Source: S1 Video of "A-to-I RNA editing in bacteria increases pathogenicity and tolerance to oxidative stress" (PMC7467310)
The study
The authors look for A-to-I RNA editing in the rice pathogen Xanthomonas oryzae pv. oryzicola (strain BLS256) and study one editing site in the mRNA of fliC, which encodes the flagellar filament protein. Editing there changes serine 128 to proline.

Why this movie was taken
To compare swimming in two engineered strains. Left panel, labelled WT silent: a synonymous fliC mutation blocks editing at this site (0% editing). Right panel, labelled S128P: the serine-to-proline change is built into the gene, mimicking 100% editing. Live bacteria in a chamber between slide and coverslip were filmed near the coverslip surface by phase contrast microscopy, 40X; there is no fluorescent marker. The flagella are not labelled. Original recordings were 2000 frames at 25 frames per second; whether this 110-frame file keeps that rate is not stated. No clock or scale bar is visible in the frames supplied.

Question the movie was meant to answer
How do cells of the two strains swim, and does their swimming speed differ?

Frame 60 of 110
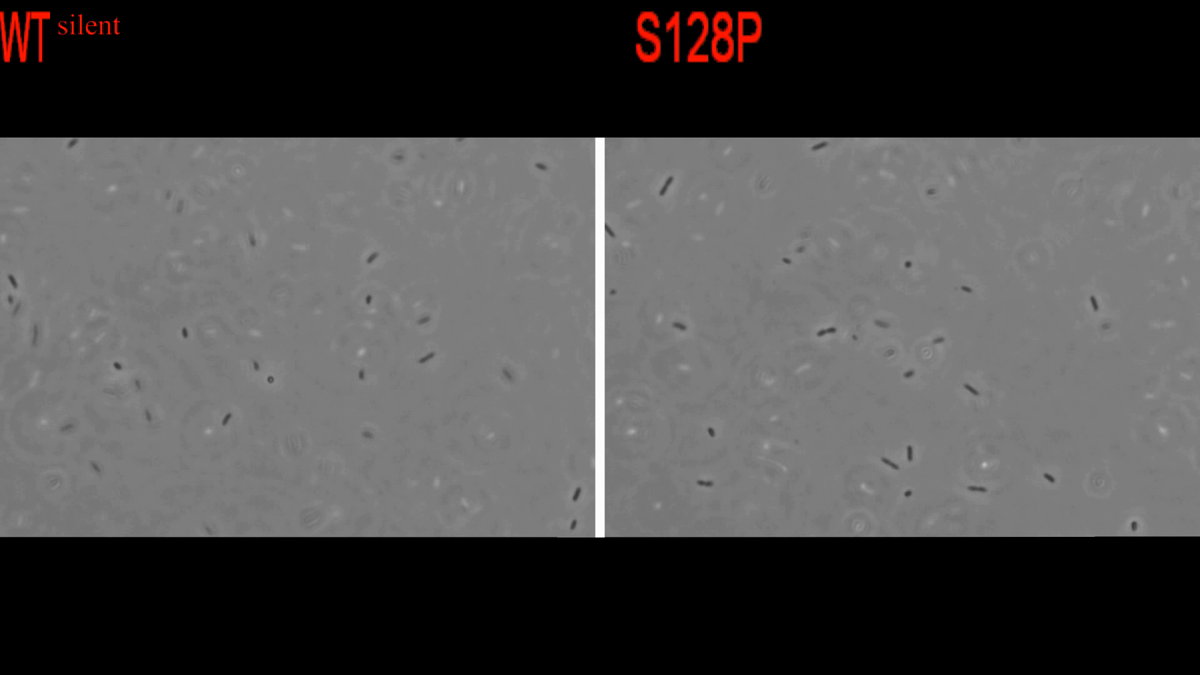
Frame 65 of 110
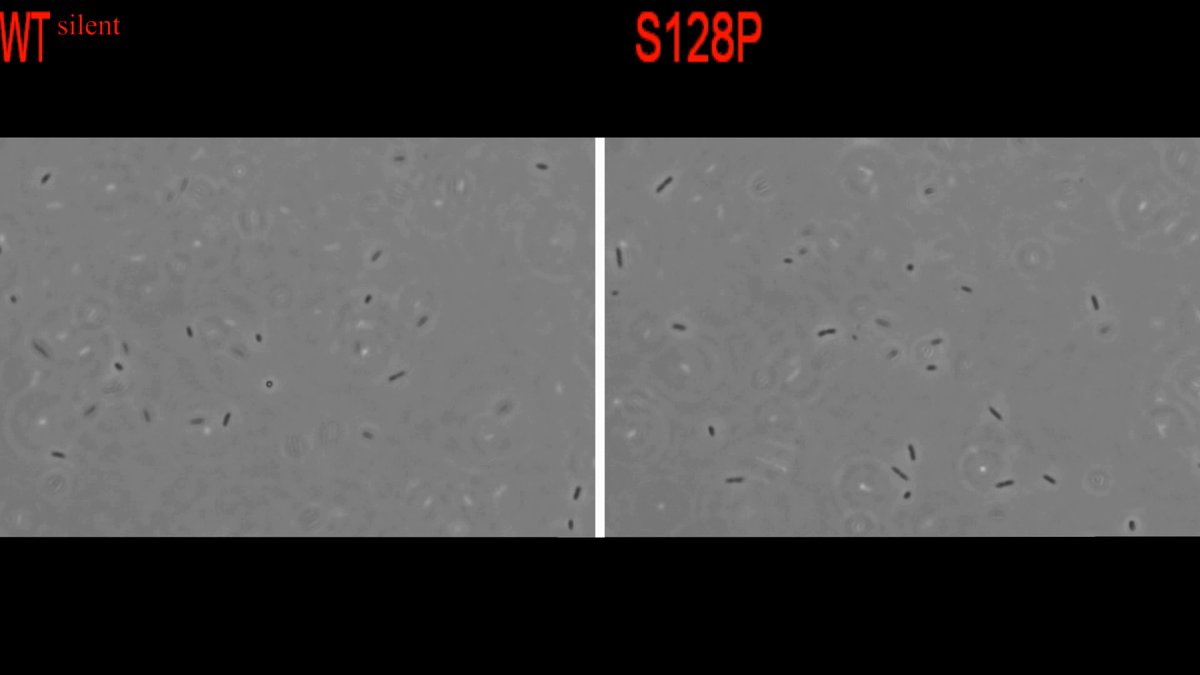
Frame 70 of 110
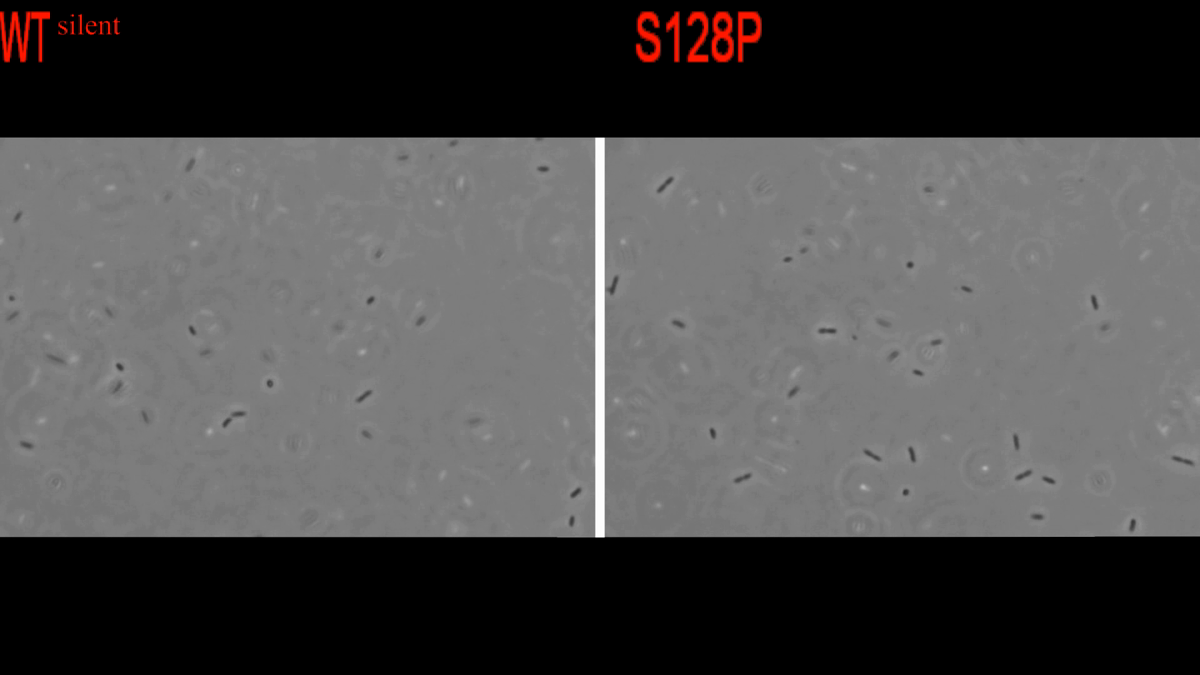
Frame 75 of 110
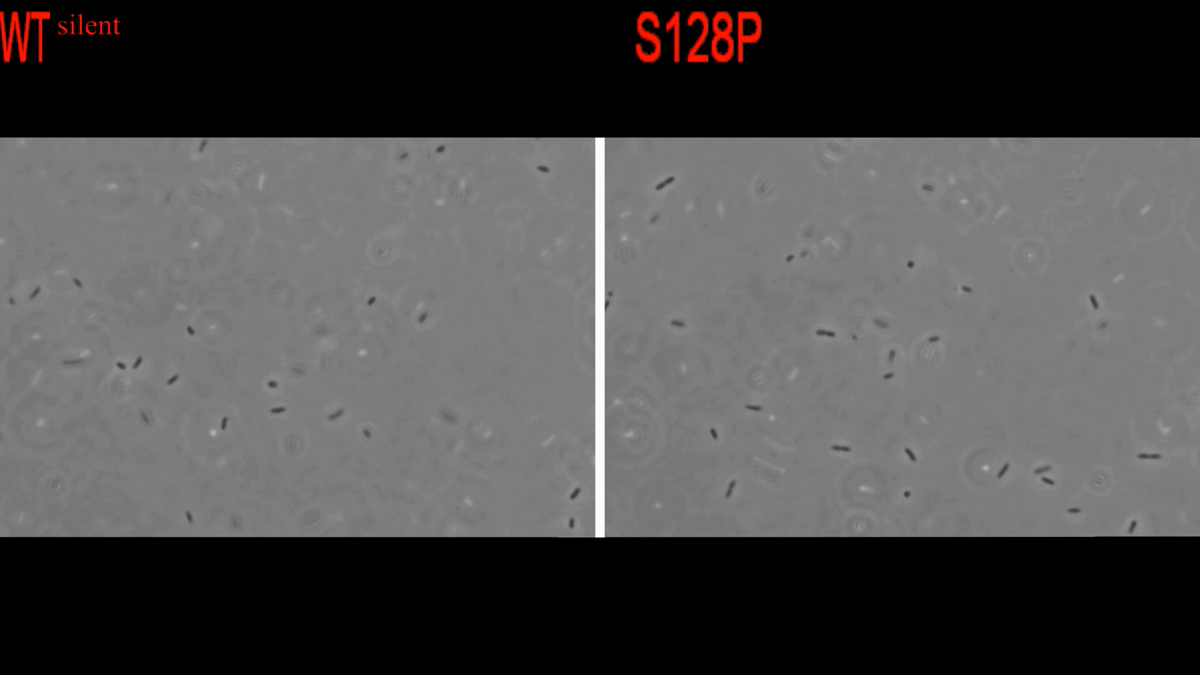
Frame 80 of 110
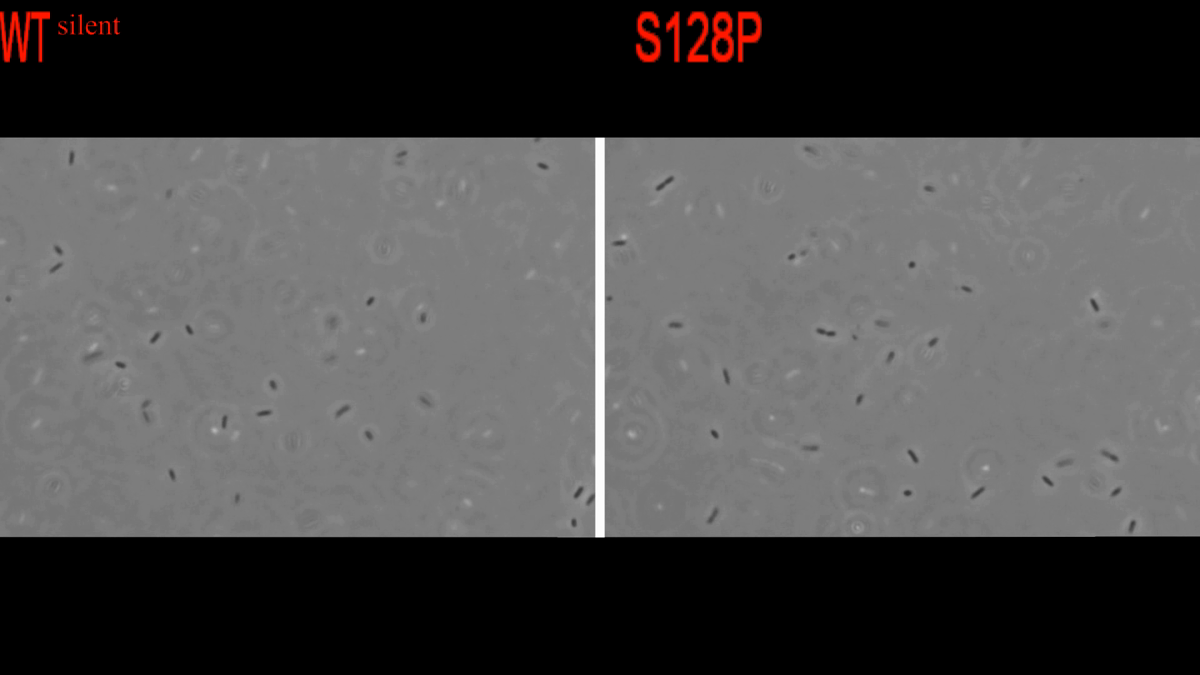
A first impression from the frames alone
A slow WT silent cell swims a continuous anticlockwise half-circle, tilted out of the focal plane. Seen: the blurred rod points steeply at frames 60-61, then down-right at 64-70, level at 75-76, up-right at 79-82 and upright by 86-91, while its centre goes down, right and then up. This is about a half turn of heading on an arc roughly four body lengths across. By my reading of the sheets it covers less than half the distance per frame of clear swimmers nearby. A bright patch sits at its leading or upper end from about frame 70 to 85, and rings appear from 85, so the body is probably tilted relative to the focal plane. One of the two long rods leaving the crossing after frame 91 bends on from up-left toward left, so the same cell may have turned further, but identity through the crossing is uncertain. Established: polarly flagellated cells near a wall swim in circles. Inference: this is a WT silent cell held in a tight wall orbit, slowed by drag or by swimming nose-tilted. It shows that strong curvature is not special to S128P, and that selecting sharp cells for tracking may remove the slow, tight-turning WT silent cells and create part of the apparent strain difference in turning.

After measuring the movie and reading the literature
One long bacterium swims a near-complete circle
One long, slightly out-of-focus rice-pathogen cell really does swim a smooth arc, as some cells of both strains do; in this short clip, counting only sharply focused cells would miss it and make the two strains look more different in turning than they are.

What cannot be tested comes first: nothing in this movie measures depth or shows flagella, so the glass as cause of the turn is inferred. A test of constant curvature also went against a steady orbit.

The half-circle is real. One rod is tracked without a jump at frames 60-86, its axis turning about 166deg, on an arc about four body lengths across. The arc is tighter before frame 70 (radius about 23 px) than after (49 px). The turn probably began at frames 24-25: a long rod crosses two shorter cells at 46-58 and stays distinguishable by length. If it is one cell, it turned about 277deg by frame 86, ending 18 px from its start. After 87 identity is lost.

Two details are wrong. At 60-86 the cell moves 4.3 px per unique frame against a WT median of 4.99. None of 33 WT tracks is twice as fast and 13 are as slow or slower. It was slower earlier (3.6). And the bright patch is not its raised nose: a separate blob approaches from 62 px away, then slides from front to back. Its arrival coincides with looser bending and higher speed, so an effect of contact is possible, but the turn began before it.

Smooth arcs are found in 4 of 33 moving WT silent tracks and 7 of 29 S128P tracks (p=0.32). Strong turning is thus not special to S128P in this clip. The first reader also feared that selecting sharp cells could create a strain difference. My first report dismissed this; a direct test gives it some support. All four WT arcs are blurred, so keeping sharp cells leaves 0 of 14 against 7 of 25 (p=0.036; 0.07 at a stricter cut). The cut-off was chosen afterwards, and within WT the blur effect is not significant (p=0.12, or 0.24 without this rod), so this is a caution and not a finding.

The best explanation is known behaviour: curved swimming near a surface. P. aeruginosa near glass shows curved tracks and slower cells turning more (PMC5155295), as WT tracks do here. Body length is not a secure cause once speed is held constant (p=0.11).

In the passages and figures read, the paper reports speed only, after excluding tracks under 2 s and applying a speed threshold, and claims nothing about turning. S2 is a biofilm rendering and cannot test it. What is left as new is one example in this species and a small warning about focus selection.

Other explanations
1) Arc stitched from different cells: about 3% for 60-86; about 10% for joining 24-46 to 60-86 (lengths stay distinct); about 50% for choosing the rod that leaves after 91.
2) Nose-tilted cell with the patch as its own end: about 10%. For: low contrast, rings from 85. Against: the patch exists separately at 61 and slides from front to back. Slight tilt of the rod apart from the patch is untested.
3) The blob cell alters the rod's course: about 15%, raised after the new test. For: curvature falls and speed rises from 4.27 to 4.93 at contact; the blob reverses direction there. Against: the turn began before contact, so contact did not start it.
4) Markedly slowed by drag or tilt: about 15%. For: 3.6 px/frame at 25-45. Against: 13 of 33 WT tracks are at or below 4.3.
5) Curved body or flagellar asymmetry rather than the wall: about 15%, untested.
6) True strain difference in turning: not shown. No-reversal curvature, all cells 0.31 v 0.34 deg/px, p=0.86; sharp cells 0.25 v 0.38, p=0.09.

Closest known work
Nearest opened: PMC5155295, P. aeruginosa, polarly flagellated, near glass and host cells. It reports curved and zigzag tracks, curvature inversely correlated with speed, coexisting track classes in a clonal population, and cites a circle radius of about 14.6 um near glass. Same: slower cells curve more, and curved and straight tracks coexist. Differs: species, hundreds of tracks; no focus-selection test in the passages read. Left as new: an example in X. oryzae pv. oryzicola and a within-clip warning about focus selection.
PMC4438609 (opened): simulations of E. coli-type cells circling at walls; handedness depends on slip, curvature on body shape. Differs: simulation, flagellar bundle.
PMC6739365 (abstract only): circular near-surface tracks of peritrichous bacteria.
PMC7029496 (abstract only): X. campestris flagellar and pilus motility; no trajectories in the abstract.
Searches 16-19, 22, 23, 25, 31 returned no near-wall trajectory study of X. oryzae; absence from these searches only.

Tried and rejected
Rejected: stitched arc for 60-86; patch as the rod's own tip; less than half the speed of others at 60-86.
Withdrawn from my first report: 'returns within a few px' (18 px at frame 86); equal curvature before and after contact (it falls); the length-curvature link as novel case (rho 0.48, p=0.005, but partial on speed p=0.11; without reversals 0.07); 'selection claim not supported' (a check gives it some support).
Other measurements against my reading: without reversals, blurred WT tracks curve more (rho -0.44, p=0.02; without this rod -0.39, p=0.051), while the opposite S128P trend weakens (0.49, p=0.007 to 0.35, p=0.09). Panels differ in contrast (p=0.02). Circle residual is 2.1 px for 30-86, so no single circle fits the whole path.
Limits: one clip per strain, tracks can split one cell into two, many comparisons uncorrected, no calibrated depth or scale. Speed does not differ between strains (p=0.77).

